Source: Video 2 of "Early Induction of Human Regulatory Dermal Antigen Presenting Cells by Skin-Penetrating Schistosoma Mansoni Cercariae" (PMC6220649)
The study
The authors put S. mansoni cercariae (larvae with a head and a tail), either untreated or radiation-attenuated (20 krad), on pieces of living human abdominal skin kept ex vivo. They image the larvae and the skin, then test how antigen presenting cells in the skin respond.

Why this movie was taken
It is one of two live-imaging videos of cercariae added to the epidermal side of a small skin explant (4 x 8 mm) in a confocal dish. The file has no descriptive caption; it may show the attenuated larvae (the second condition in the matching figure), but this is unsure. Cercariae are labelled with the fluorescent dye Cy5-methyl-methyl (red). Skin autofluorescence under 405 nm excitation is blue; the dermis is the blue tissue. Single panel, time-lapse confocal, 10x objective. The study imaged the first 30 min; frame interval, clock and scale are not given for this file.

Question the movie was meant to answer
How do cercariae behave at the skin over time, and do their position and body form change?

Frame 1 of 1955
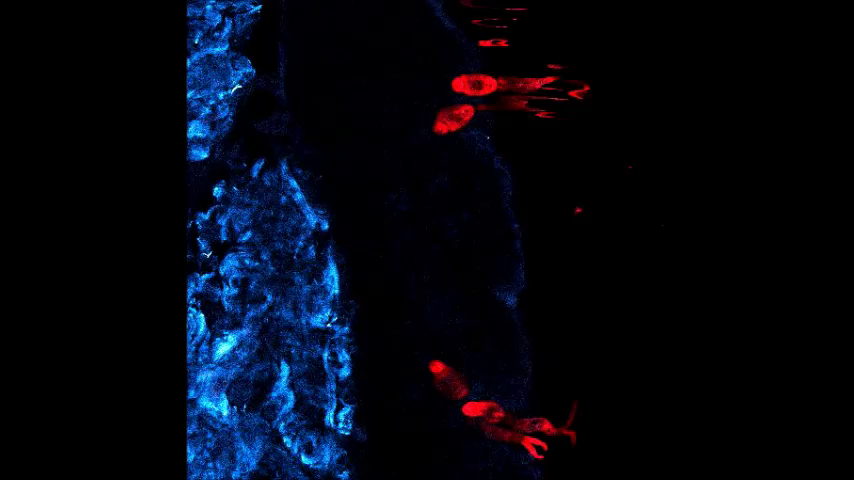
This is a host-parasite encounter at the surface of living human skin. The dermis, rich in collagen and elastin, gives the strong autofluorescence. Outside it lies a nearly dark zone bounded by a faint edge, probably the weakly fluorescent epidermis and its surface, although it looks thick for epidermis and may be cut obliquely. Each *S. mansoni* cercaria has a muscular body, the future schistosomulum, and a forked tail that swims and provides thrust. From other work, skin lipids trigger attachment; acetabular and head glands then release adhesive mucus and proteases as the body elongates and contracts its way inward, usually shedding the tail. The movie asks whether these larvae, possibly radiation-attenuated, advance and change form.

Invasion appears to be already under way. At least four larvae have their bodies at or inside the faint edge, and their tails trail outward. Two neighbours have compact, oval bodies, while their tails break into horizontal streaks because they beat faster than the scanner draws each line; similar streaks suggest another active larva nearby. In the other cluster the forked tails are sharply resolved, so they are moving little. The deepest body there has a bright, narrow tip pointing toward the dermis, probably its anterior end probing forward. Its own tail cannot be assigned with confidence. No labelled body has reached the dermis in this plane.

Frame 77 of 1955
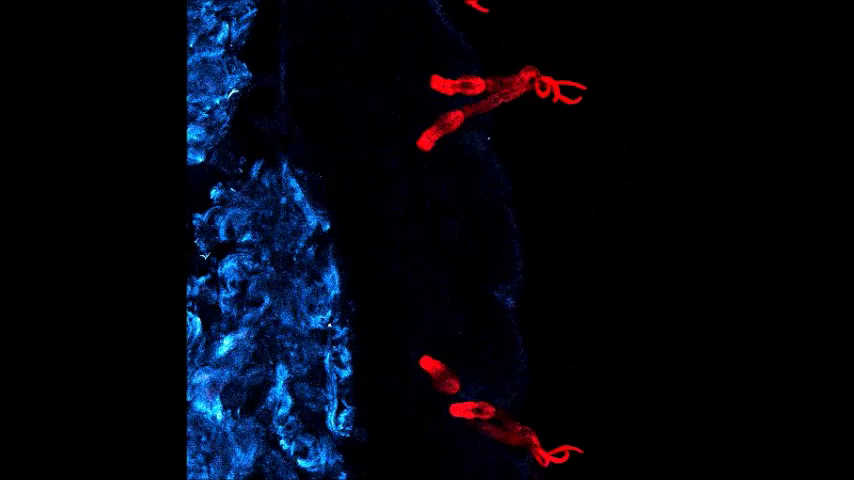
The two neighbouring larvae shift from sustained tail beating toward a burrowing posture, in which the tail works only in bursts. Their streaked tails soon resolve into slowly curling forks, although hard beating returns around frame 49 before the forks coil again, while their oval bodies gradually become long and narrow. The upper larva extends first and its neighbour follows. Each pushes a blunt, brightly labelled front end toward the dermis, probably by squeezing circular body-wall muscle to drive the head region forward.

The rear ends also move inward, in the upper larva about half as far as the front and well beyond the slight drift of the skin, so the larvae both elongate and advance. The dark centre of the upper body, probably poorly labelled internal tissue such as glands, lies behind the extended front. Gland secretions may be softening the path, but the dye does not report them.

The other pair also edges inward in a similar drawn-out form. In the pair with active tails, both tails remain attached, so entry has begun without visible tail shedding there, and no body has reached the dermis.

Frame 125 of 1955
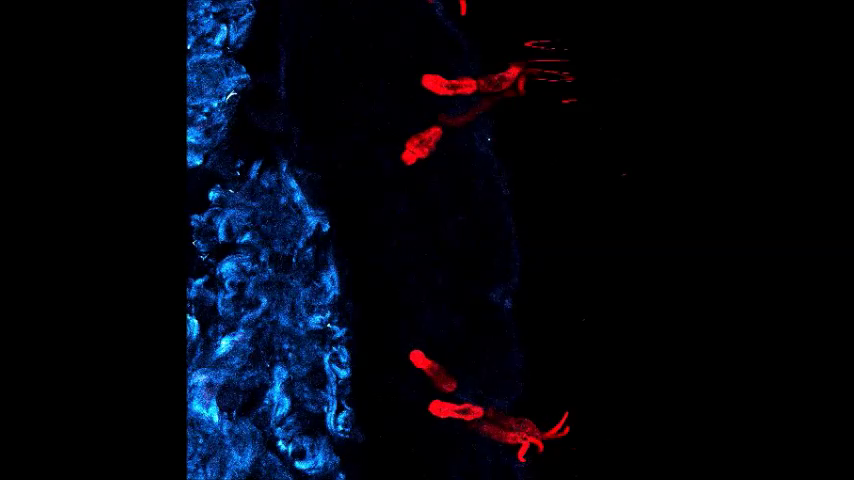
The lower of the two neighbouring larvae completes a crawling stroke and appears to begin parting from its tail. It first lengthens behind a swollen front end, then shortens and thickens as its rear catches up, moving farther inward than its front. This fits circular muscle extending the head, the front gripping the tissue, and longitudinal muscle then hauling the body in, though grip is inferred. As the rear draws in, a dark gap opens between it and the dimmer tail, whose near end now sits out of line with the body. This is probably tail shedding, but a thin or out-of-plane connection could remain.

The upper neighbour advances less and keeps its tail, which still beats in bursts; swimming has therefore become intermittent rather than been replaced by burrowing. In the other cluster, the outer larva stretches inward and the deeper one edges forward. Four fork branches there indicate two tails, one possibly belonging to the deeper body. None has reached the dermis.

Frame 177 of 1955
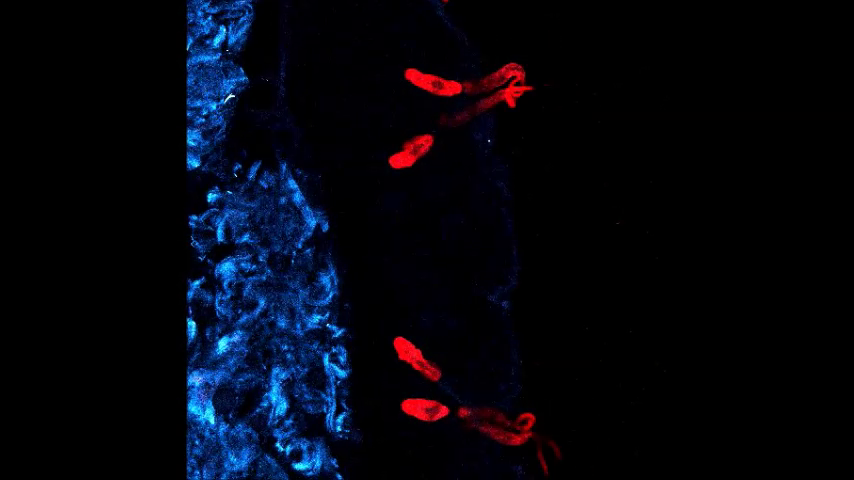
The outer larva of the lower cluster finishes a hauling stroke, and its narrow junction with the tail is drawn out as it burrows. Its long, narrow body shortens and thickens as the rear advances slightly farther than the front. A thin link to the tail is visible partway through, then a dark gap opens and leaves a rounded stump behind. Longitudinal muscle probably hauls the body in while the tail lags, stretching the junction; the gap could mean shedding, but a link outside the focal plane could equally remain, because the stump stays close behind the body.

The first larva's gap persists and widens as it moves deeper, supporting the earlier reading of shedding. Forks at the ends of the overlapping tails seem to keep curling, which would fit tail muscle that works without the body, but the tails overlap too much to be sure. The upper neighbour advances with its tail attached, still alternating beating with pauses, so entry does not require shedding first. The deepest larva also advances, and its rear already lies more than a body length from any visible tail. The skin barely shifts, so these are real movements, but no body has reached the dermis.

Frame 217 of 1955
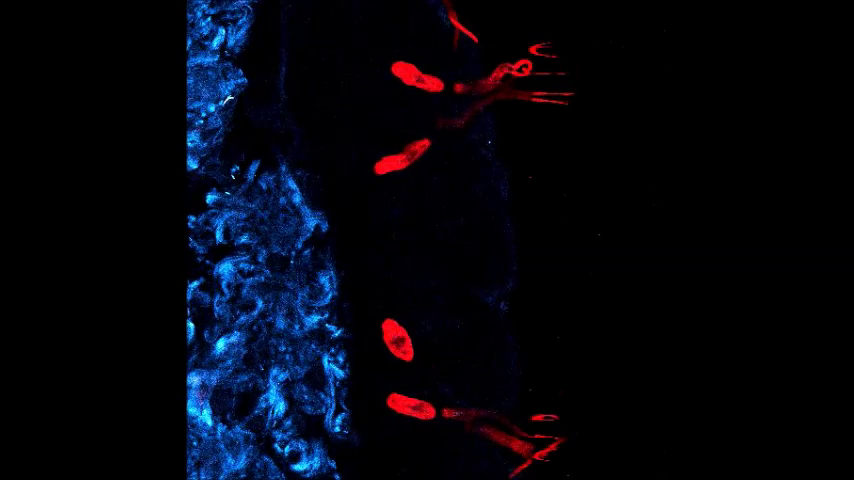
The larvae keep crawling inward, out of phase with one another, and the upper neighbour now begins to part from its tail. A narrow gap opens behind its body, briefly almost closes while the tail beats hard, then widens as body and stump both move inward.

Its lower neighbour, already without a visible tail connection, starts a new extension: its front pushes inward while its rear stays nearly still. Burrowing therefore needs only the body's own muscle. The deepest larva does the reverse, shortening into a compact oval as its rear catches up, and turns more parallel to the dermal border. The lower of the two tails behind that cluster, probably its own, stays where it is at the skin surface while the body moves away, so this larva too has probably parted from its tail.

The outer larva's stump has followed its body with almost no change in gap, so shedding is doubtful there: an unseen link may tow the tail, or beating may push it along the tunnel. The lower neighbour's stump barely moves, supporting true separation there. Streaked forks suggest that this detached tail still beats, although the tails cross. No body has reached the dermis.

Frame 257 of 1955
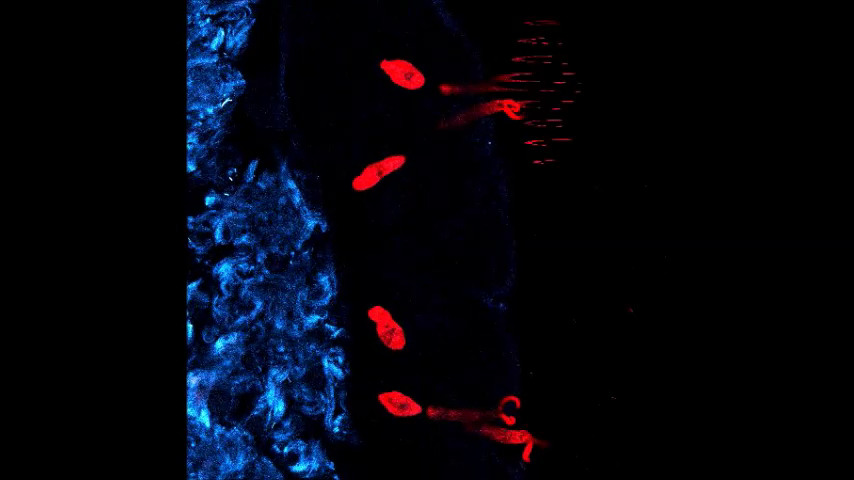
The lower neighbour burrows on without its tail, moving inward by about two fifths of its body length. Front and rear advance by similar amounts while its stump stays put, so true separation is now well supported.

The upper neighbour hauls in its rear: the body shortens and thickens, the gap to the tail grows, and by the end a small anterior tip pokes out, probably starting another stroke. Its tail then beats hard and the gap narrows slightly. If no unseen link remains, tail muscle can beat without the body and may push the stump down the tunnel.

The outer larva probably still holds its tail: its rear repeatedly tapers to meet the stump, and both move inward together.

The deepest larva re-extends a rounded front behind which the body narrows, through muscular squeezing or a tight passage in the tissue. It moves obliquely along the dermal border as well as inward, still leaving behind the tail that is probably its own. None has reached the dermis.

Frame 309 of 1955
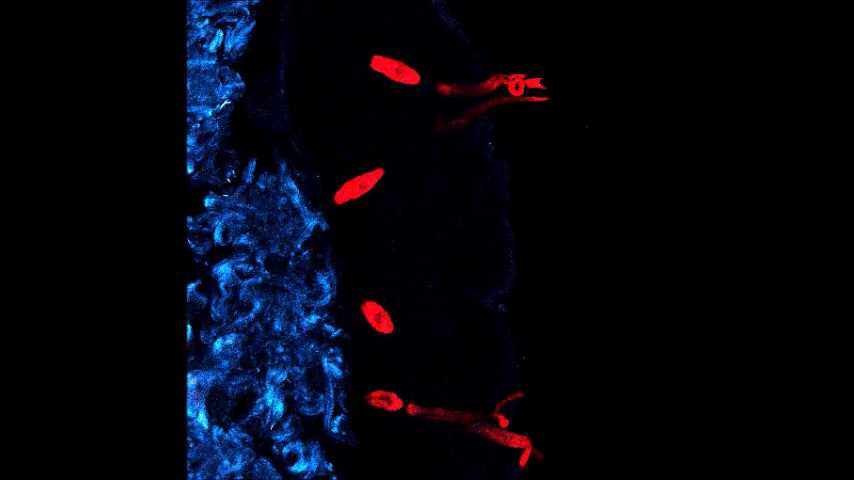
The lower neighbour, still tailless, keeps burrowing and advances by another third or so of its body length. Its swollen front merges into a smooth outline as the rear catches up, then the body lengthens and shortens again in repeated crawling strokes. Its front now lies less than half a body length from the dermis, so it rivals or passes the larva called deepest.

That larva quickly loses its waist and becomes a compact oval, its rear moving farther than its front, still oblique to the dermal border.

The outer larva appears to tow its tail: the stump follows the body closely while the quiet fork lags, so the tail stem stretches. This favours an unseen link over pushing by tail beats. Its larger dark centre may be weakly labelled internal tissue or a change in focal plane.

The upper larva advances its front more than its rear while its stump barely moves, strengthening the case for separation; its tail beats only intermittently. None has reached the dermis.

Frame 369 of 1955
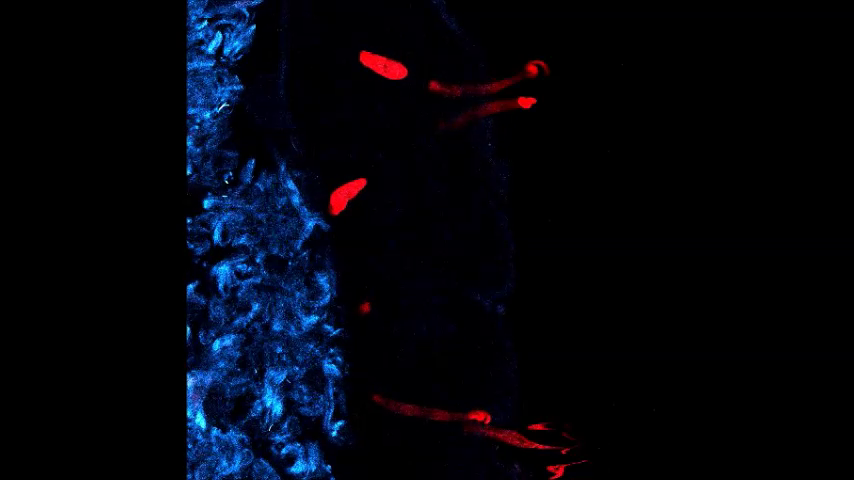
Two larvae probably burrow out of the optical section while the skin around them stays sharp. The outer larva of the lower cluster fades to a speck and vanishes, yet its tail glides inward into the space the body left. This supports towing by a still-attached, unseen body, so its disappearance is unlikely to mean death or dye loss. The larva called deepest shrinks steadily toward its front end until only a dim spot remains, as expected if it turns steeply through the plane. Neither is seen entering the dermis.

The tailless lower neighbour hauls in its rear, becoming shorter and thicker. Its front stops advancing about a fifth of a body length short of the dermal fluorescence, bulging to one side and bending along the border. It may be meeting resistance at the basement membrane, or searching for a way through; the label cannot distinguish these.

The upper larva advances modestly, its rear briefly tapering before rounding off. Its stump follows most of the way, through both hard beating and slow curling, so either a push from the tail or an unseen link could be carrying it.

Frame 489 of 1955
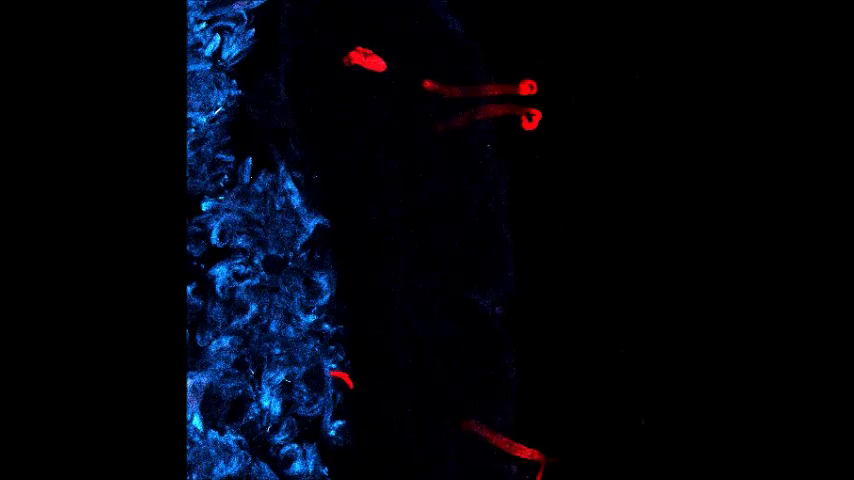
The skin now takes in a larva's tail as well as its body. In the lower cluster, the outer larva's tail glides across the outer layer until only its forked end remains visible, curling at the dermal border and overlapping its edge. Its body is probably still attached and pulling from outside the focal plane, although the tail could be swimming along the tunnel. Shedding is therefore not required even for deep entry.

The tailless lower neighbour hauls in its rear, shrinks to a spot beside the dermis, then disappears. This resembles the deepest larva, whose spot also vanishes, and suggests a steep turn through the optical section; dermal entry is not shown.

The upper larva advances while its stump follows only about a third as far. The widening gap makes true separation likely. Its front becomes uneven with dark patches, perhaps poorly labelled head or gland tissue, or a front leaving focus. The abandoned tails still beat in bursts and coil, so tail muscle probably outlives detachment.

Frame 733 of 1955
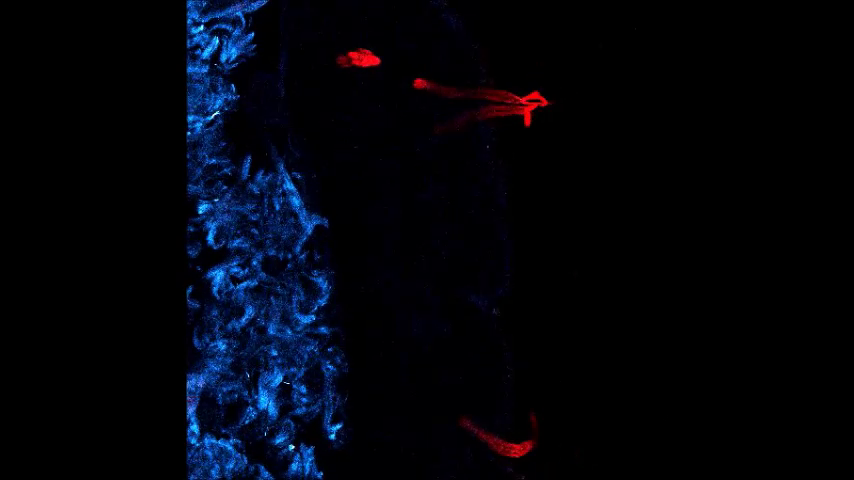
Invasion now slows sharply in this plane: only the upper larva's body remains visible, and it creeps about a tenth of a body length beyond the skin's slight drift, although this interval is twice as long as the last. It swings from oblique to nearly perpendicular to the skin surface and narrows, while its patchy, dimmer front edges toward the dermis. It may be pausing, meeting resistance or tilting out of focus; with no untreated larvae to compare here, the slowdown cannot be blamed on irradiation. Its tail stump creeps in slightly more than the body, so the gap shrinks a little. With the body nearly still, that fits tail beating pushing the stump better than towing.

The outer larva's forked tail end fades early beside the dermis and stays out of sight for the rest of the interval, so the whole animal has left the section; whether it lies in dermis is unproven.

The three remaining tails keep curling, extending and beating in bursts, yet their stems hardly advance. The two whose bodies have left, the lower neighbour's and probably the deepest larva's, appear abandoned but still contractile, showing that tail movement alone does not report successful burrowing.

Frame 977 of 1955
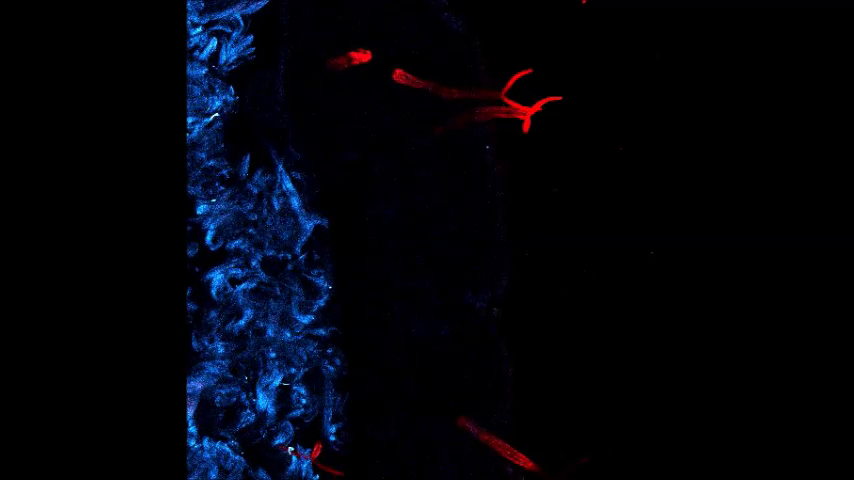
The upper larva keeps creeping while its tail catches up. The body moves in by about a sixth of its length, no slower than before: its front dims and reaches inward, perhaps a new probing stroke or a tilt out of focus, and its rear follows. The tail moves farther, fork base and stump together at first, mostly in the first half of the interval, and the gap shrinks by more than a third. This strengthens the case for a detached tail being pushed along the tunnel by its own curling forks, though an out-of-plane link is not excluded. The lower neighbour's tail keeps flexing without advancing, possibly because it has less purchase.

A forked structure appears at the dermal border beside the lower cluster's path, first in a dark cleft between dermal lobes, and changes shape repeatedly. One thin arm comes to overlap dermal tissue while another points outward from a short bright piece, as expected of two forks and a stem. It is probably the outer larva's tail returning to the section. Overlap within one section suggests, but does not prove, dermal entry; another larva is possible.

Another labelled larva with a compact body briefly appears outside the skin, so not all have attached.

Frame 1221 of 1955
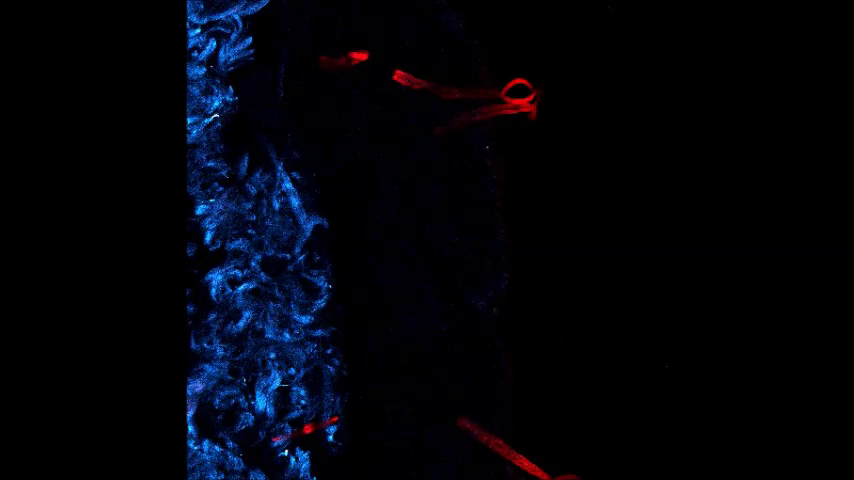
The upper larva makes one small crawling stroke, at much the same slow pace as before. Its dim front extends inward first; later its rear follows by a smaller amount, leaving the body narrower and slightly longer while the skin hardly moves. The gap to its tail widens slightly because the stump stays put even though its forks curl, close into loops and flick open. That supports separation and shows that curling alone does not always push the stump along. The other two outer tails also flex without advancing, so their muscle still works but probably has little grip.

The tail beside the dermis shifts along the border, then settles into a nearly straight line with a bright centre. This fits two forks spread apart, with the stem leaving the section at their junction. The forks overlap dermal lobes, but the centre lies in the dark cleft between them, so the stem may sit in an epidermal ridge or a gap rather than in dermal matrix. Its later stillness could mean confinement by the surrounding tissue or fading muscle activity. Dermal entry by its body remains unproven.

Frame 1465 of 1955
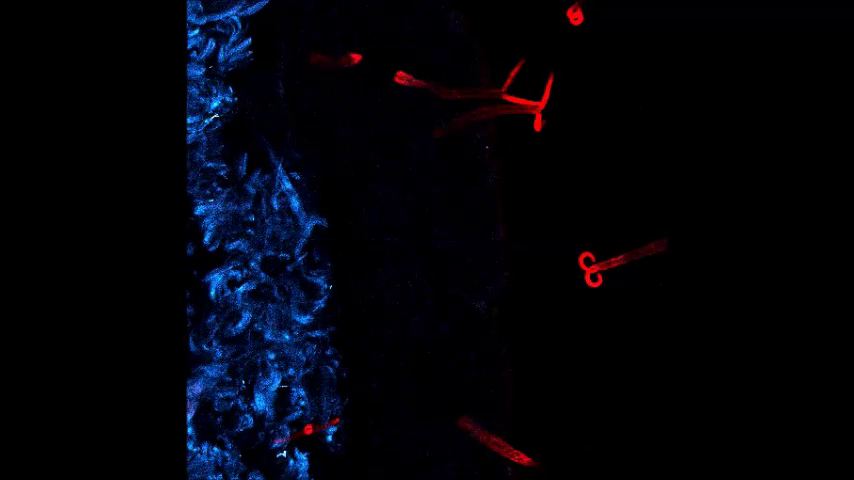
The upper larva keeps burrowing slowly by crawling: its dim front reaches further toward the dermis and its rear follows by a smaller distance, while the skin barely moves. Its tail stump stays put and rounds off, so the gap widens again. This supports separation and shows that the body advances without tail thrust. Both outer tails near it still open, bend and loop their forks without gaining ground.

Among the dermal lobes, the trapped tail stays in place, and its bright centre now looks like a small ring at times. This fits a tail stem seen end-on, with a labelled surface around a poorly labelled core, and strengthens the idea that the stem leaves the section there, in the cleft between the lobes. One fork fades, probably tilting out of focus; its body remains unseen.

Outside the skin, a cercaria with a long body and attached tail passes through. Later a tail lingers with its curled forks facing the skin. From other work, cercariae often swim tail-first, so this may be a resting swimmer, but a shed tail is equally possible.

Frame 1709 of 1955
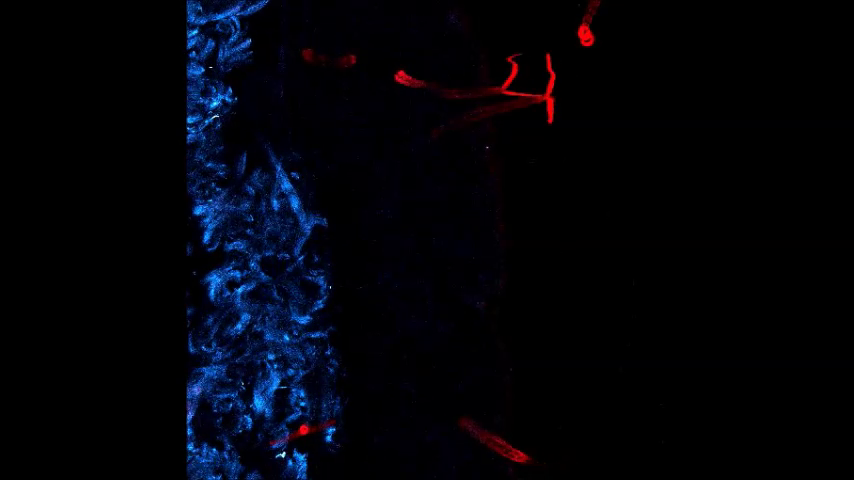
The upper larva keeps burrowing at a low pace, its front advancing about a seventh of its body length while the skin holds still. The front moves first and the rear follows later and less, the same order as in earlier crawling strokes. Its rear label dims, recovers and dims again as the front becomes easier to see, and the body ends slightly bowed; probably it is flexing or tilting through the focal plane rather than losing dye. It has not reached the dermis here.

Its tail stump stays where it was, so the gap widens. Both outer tails bend and kink their forks, at times fast enough to blur, yet gain no ground: tail muscle remains active long after separation but does not drive invasion.

Among the dermal lobes, the trapped tail kicks: around frame 1577 its forks swing outward and a short length of stem swings into the section, before the bright centre stretches and becomes a small ring again close to its old place. Tail muscle is therefore still active there, or an unseen body is tugging it.

Outside the skin, the lingering forked tail leaves the section; another drifts slowly, its forks curled. The skin surface itself becomes slightly brighter in the larval dye channel, perhaps from dye or material shed by larvae.

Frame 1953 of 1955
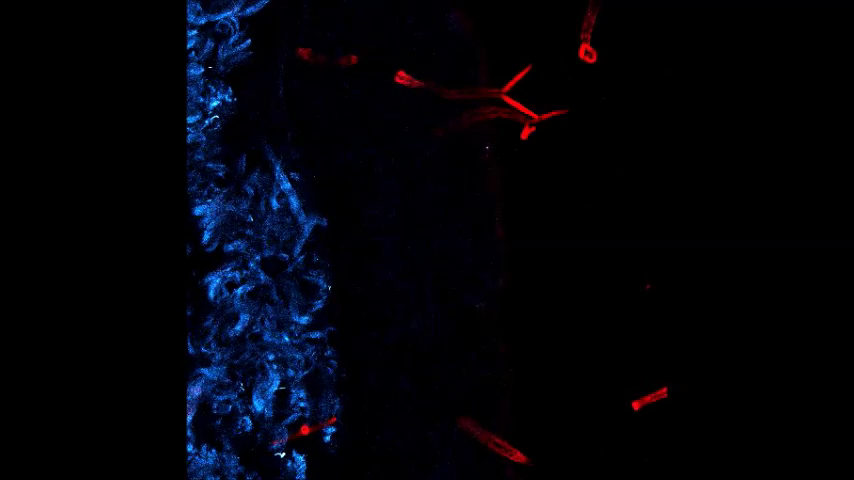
The upper larva begins another crawling stroke but does not finish it before the movie ends. Its front reaches about a tenth of a body length closer to the dermis while its rear stays put, so the body ends longer and slightly bowed. Circular muscle probably drives the head forward, with the hauling phase still to come. It remains short of the dermis.

Its tail stump does not move, although the forks kink and then straighten again. The neighbouring tail arches its stem and coils its forks, swinging sideways without burrowing. Tail muscle thus stays active to the end, while invasion depends on the body.

Between the dermal lobes, the trapped tail's ring briefly smears into a streak, then returns to the same place: it flexes or is tugged, but makes no net advance.

Outside, a tail with curled forks appears and leaves, and other labelled larvae or tails cross the section, among them an intact cercaria with its tail attached, so not all have entered. Dermal entry by a larval body remains unproven here.

